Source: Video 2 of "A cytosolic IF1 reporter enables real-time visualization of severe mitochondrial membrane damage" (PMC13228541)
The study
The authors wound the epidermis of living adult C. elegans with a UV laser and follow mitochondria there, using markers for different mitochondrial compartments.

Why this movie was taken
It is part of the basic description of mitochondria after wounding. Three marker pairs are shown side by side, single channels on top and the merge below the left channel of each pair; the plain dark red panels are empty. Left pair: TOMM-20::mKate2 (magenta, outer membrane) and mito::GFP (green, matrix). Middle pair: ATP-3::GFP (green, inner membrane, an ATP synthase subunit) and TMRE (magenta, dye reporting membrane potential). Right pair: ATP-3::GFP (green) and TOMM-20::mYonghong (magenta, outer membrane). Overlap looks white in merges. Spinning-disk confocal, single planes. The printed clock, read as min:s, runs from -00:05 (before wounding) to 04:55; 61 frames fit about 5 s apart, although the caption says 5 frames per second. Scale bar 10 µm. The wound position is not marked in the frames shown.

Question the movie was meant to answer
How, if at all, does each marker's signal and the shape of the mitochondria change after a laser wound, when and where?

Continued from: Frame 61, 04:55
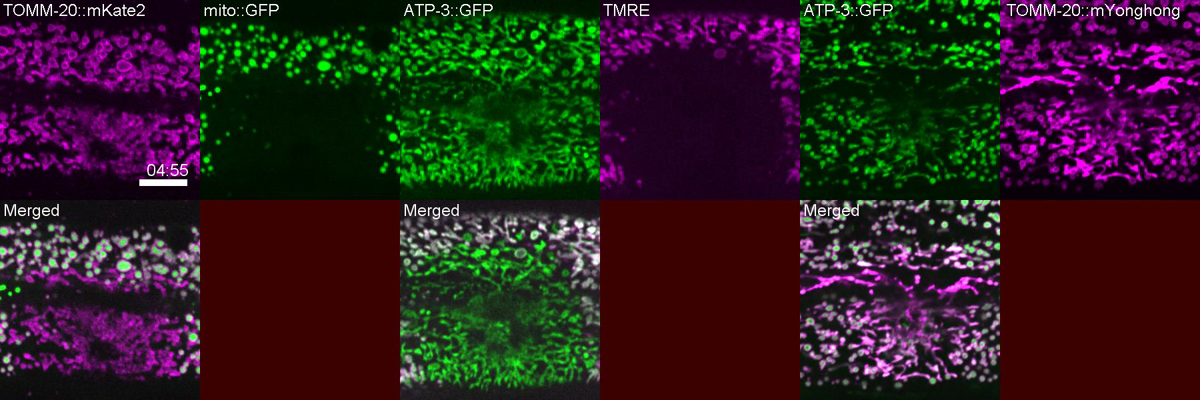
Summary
The adult epidermis is mainly one syncytium, hyp7, so a local puncture can reach many mitochondria through shared cytoplasm. Before wounding (-00:05), its mitochondria are short rods to branched tubules, with TMRE showing a potential across the inner membrane.

By 00:00, those around the wound lose TMRE in one animal and mito::GFP in another, while ATP-3 and TOMM-20 still outline them. Both signals pass through a cytosolic haze that largely clears by 00:15, which favours matrix release through a widely opened inner membrane where mito::GFP is lost.

Two slower responses follow. From 00:05 to about 00:50, mitochondria outside the emptied zone shorten and swell into spheres, and seam tubules bead. From 00:15, mitochondria at the TMRE border regain dye one by one, some within 15 s of the wound and others after a minute or more, until this nearly stalls by about 03:35.

The core does not recover by 04:55 and the rounded shapes persist. A brief calcium surge, strongest near the wound, could explain these responses, but calcium was not imaged.

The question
TMRE and mito::GFP disappear within about five seconds across a zone tens of micrometres wide. Neither returns to the core by 04:55, but TMRE returns to a rim of border mitochondria, shrinking the field's TMRE-free area from about 1,380 to 1,270 µm² (8%). Mito::GFP shows no comparable return. TOMM-20 and ATP-3 persist, although ATP-3 looks dim nearest the wound in the third animal. Mitochondria around the core become spheres over tens of seconds, whereas core mitochondria stay thin and irregular.

The movie answers when, where and which marker clearly: compare -00:05 with 00:00 for loss, 00:05–00:50 for rounding, 00:10 with 00:15 and 01:00 with 01:30 for returning TMRE, and 04:55 for persistence. Here matrix and potential come from different animals; Video 1 of the same study shows both in one animal, where a band around the emptied zone keeps mito::GFP, loses TMRE and mostly regains it. Cause, fission and later fate remain open; single planes can hide links between beads.

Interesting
1. Potential and shape separate. Some depolarised, ATP-3-labelled tubules stay long, polarised neighbours become plump, and repolarised spheres stay round. Swelling may need an inner membrane tight enough to hold osmotic pressure. Confidence is moderate; image matrix, potential and calcium together in one animal, and change external osmolarity.

2. Filled and emptied mitochondria lie within a micrometre or two of each other in the first animal, and neither type visibly converts. Each organelle may have its own threshold for opening, perhaps set by calcium load. The contrast is clear but its cause is a guess; test a matrix calcium sensor and loss of the uniporter MCU-1, looking at the first 30 seconds because uptake in that mutant is delayed rather than absent (PMC13655164).

3. Loss of potential is reversible at the border and lasting in the core. Swollen, ATP-3-rimmed mitochondria stay in place while their dye vanishes and then returns, each at its own time. A brief ion leak may reseal where the matrix is kept, while matrix loss may mark the point of no return. The recovery is clear; the link to matrix retention is supported by Video 1 but its cause is a guess. Faster imaging of both markers, with an uncoupler added after dye returns, could test it.

